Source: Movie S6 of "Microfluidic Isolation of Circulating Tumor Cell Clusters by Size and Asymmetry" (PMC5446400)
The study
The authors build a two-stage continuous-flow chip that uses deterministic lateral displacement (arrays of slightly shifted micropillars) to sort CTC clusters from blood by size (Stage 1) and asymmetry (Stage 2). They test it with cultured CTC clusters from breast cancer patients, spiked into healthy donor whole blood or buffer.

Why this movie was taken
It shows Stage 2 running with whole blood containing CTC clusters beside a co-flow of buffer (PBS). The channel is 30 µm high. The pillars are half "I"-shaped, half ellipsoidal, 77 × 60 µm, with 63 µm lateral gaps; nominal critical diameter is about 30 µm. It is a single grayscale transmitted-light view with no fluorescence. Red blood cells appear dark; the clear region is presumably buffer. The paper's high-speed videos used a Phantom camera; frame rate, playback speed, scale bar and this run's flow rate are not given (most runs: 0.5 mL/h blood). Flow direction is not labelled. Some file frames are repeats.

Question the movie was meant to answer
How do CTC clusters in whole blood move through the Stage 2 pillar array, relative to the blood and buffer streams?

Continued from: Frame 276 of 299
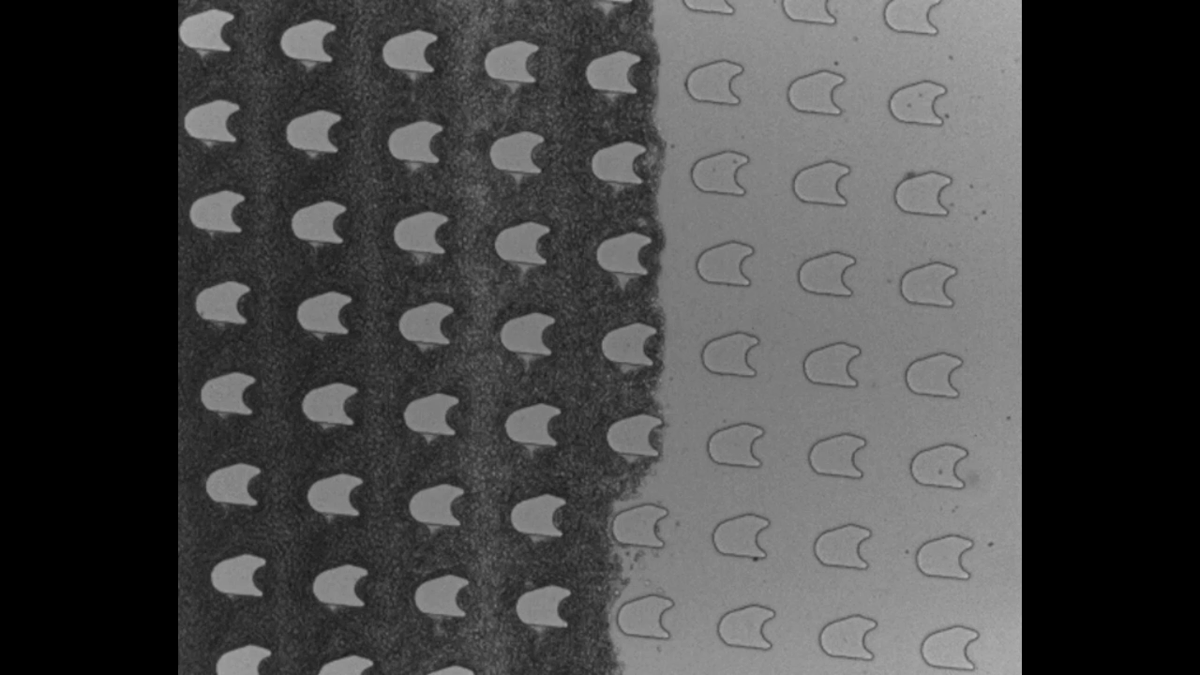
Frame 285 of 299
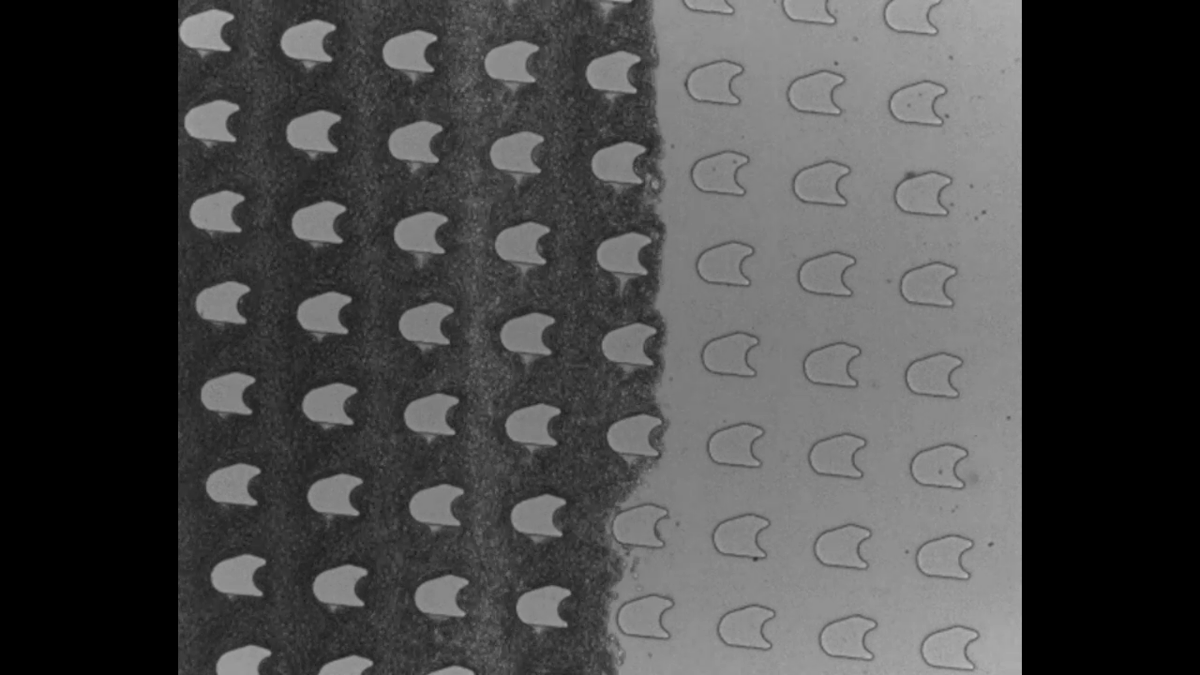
The second probable tumor cell cluster has passed the second pillar's groove on its buffer side and is now leaving the downstream tip. It advanced about 35 µm, judged against the pillars, with almost no net sideways gain. Partway along, its cells moved slightly into the groove, then back out around the lower tip. Fluid spreading into the recess and narrowing again could guide them this way, and the tip may also push them outward.

Two rounded, pale-rimmed cells in contact now stand out at the blood margin as fewer red cells cover them. Adhesion probably keeps them together, but the visible group looks smaller than the first cluster, and more cells may be hidden. Its narrow side is probably below the critical diameter, so orientation could decide whether bumping continues.

The smaller pale object ahead appears to have reached the third pillar's buffer-facing tip, also keeping to that side. Because red cells share this route, neither object has separated from blood.

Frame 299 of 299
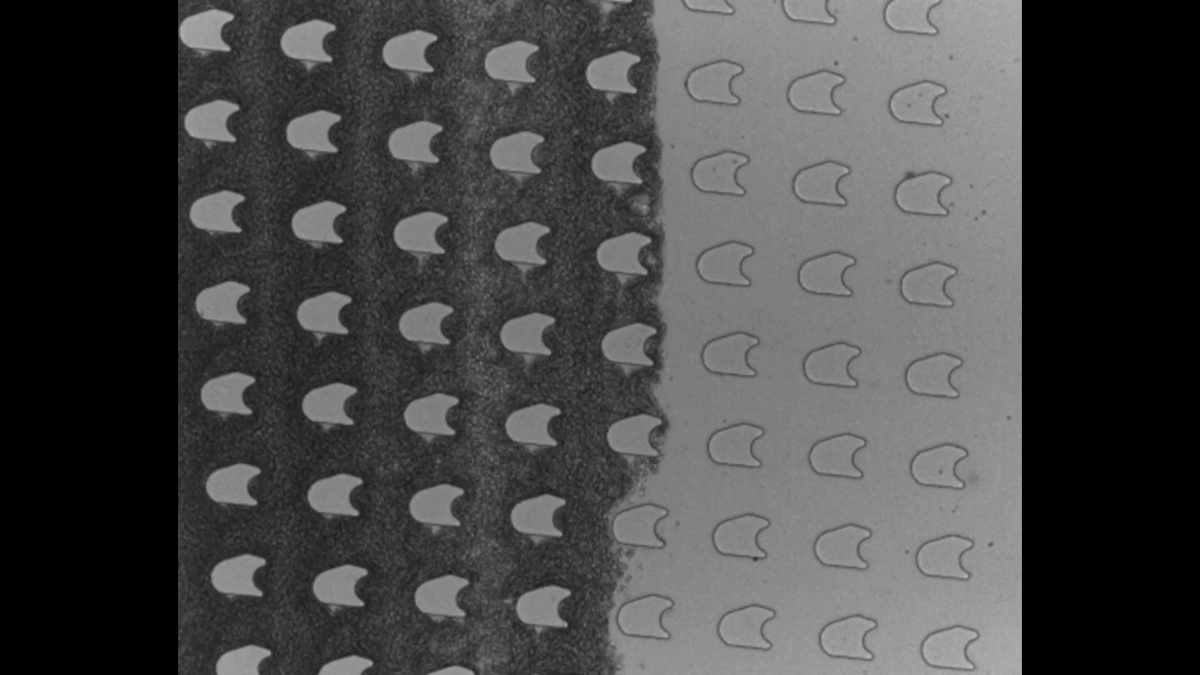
The second probable tumor cell cluster is riding the local flow between rows again. It left the second pillar's lower tip, advanced about 30 µm judged against the pillars, and slid roughly 15 µm back toward the blood, giving up much of its earlier outward shift. Fluid closing in behind the pillar probably carried it, the same inward return seen beyond the first pillar. Its cells changed from a visible pair into a compact, rounded group about 30 µm across, consistent with adhesion holding as flow slows beyond the gap. Red cells now separate it from the buffer.

The smaller pale object passed the third pillar's tip and now sits in its groove, still traveling separately.

The movie ends with the second cluster just upstream of the third pillar and slightly to the blood side of its tip, so its sorting remains unresolved. Bulk blood still steps back around the sixth pillar, with minor carryover. Only the first cluster visibly parted from the main blood stream; one case supports bumping but gives no separation efficiency.

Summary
Stage 2 turns cell cohesion into a sorting signal: cells joined tightly enough can act as one large particle that pillars bump sideways, while red cells follow the fluid. Times are file frames, since playback speed is unknown and each new image is held for about six frames.

Blood and buffer formed an established laminar boundary at frame 1. A probable tumor cell cluster came in near the blood margin between frames 10 and 16, was held on screen through about 57, and was moving by 62. It was leaving the first pillar by frame 80 and had emerged mostly into buffer by frame 144. Its cells strung out in the fifth gap at 164 and regrouped by 176. At 193 it took the buffer side of the sixth pillar, where most red cells took the other. It passed the seventh by 217 and was leaving at 219.

A second probable cluster appeared around 201. By 299 it was still among red cells, just upstream of the third pillar.

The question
The movie answers partly. The first cluster kept to the buffer side of seven successive pillars. Its center gained about 50 µm toward the buffer over about 870 µm of travel, matching the slant of the pillar line, while most red cells stepped back around the sixth. Frames 80, 144, 164, 193 and 217 show this best. It advanced unevenly, pushed outward mainly near pillar tips and sliding back at times between rows, as expected for displacement rather than zigzag motion in arrays of grooved pillars (PMC11946269). Two observations carry the case. It crossed the red-cell margin along the first four pillars, moving outward about 35 µm while the margin drifted only about 15 µm, and it stayed out where the margin stepped back, which it still did after the cluster left (242). The buffer side alone proves less, since small particles already in buffer passed there too. Only one cluster visibly separated, it began near the margin, some red cells carried over, and the second remained unresolved. Efficiency, cluster identity and the role of asymmetry are untested.

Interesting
1. The first cluster repeatedly lengthened beside pillars and regrouped (144, 164–176, 193–217). At the seventh pillar, cells lagging on the blood side became the trailing end, as a turning cluster would show; in the same paper's Movie S2 an elongated cluster swings this way at similar pillars while largely keeping its outline. Here the visible length also changed, from about 65 to 50 µm (164–176), so compliant junctions may let cells rearrange as well. I am confident of the shape changes, less so of the balance between turning and deforming. Faster, higher-magnification imaging with membrane and E-cadherin labels, with and without calcium chelation, would test this.

2. The red-cell margin dented upstream of pillars as the cluster passed; dents at the third and fourth pillars refilled. At the sixth, red cells on the upstream face thinned before the cluster came near (by about 128), crowded in as it approached (176), and then stayed much sparser from about 217 to the end than at frame 1. A cluster may briefly redirect flow, changing red-cell carryover. The dents are clear; the cause of the lasting thinning is uncertain, since the earlier change suggests pump drift could contribute. Tracer beads and cluster-free controls would help.

3. Small round particles trailed the first cluster (94, 164, 219). At about 8–11 µm they are smaller than its 14–18 µm cells, which favors red cells or leukocytes over shed tumor cells, but size alone cannot settle it. Prelabeled tumor cells plus CD45 staining, tracked from the inlet, would distinguish them.

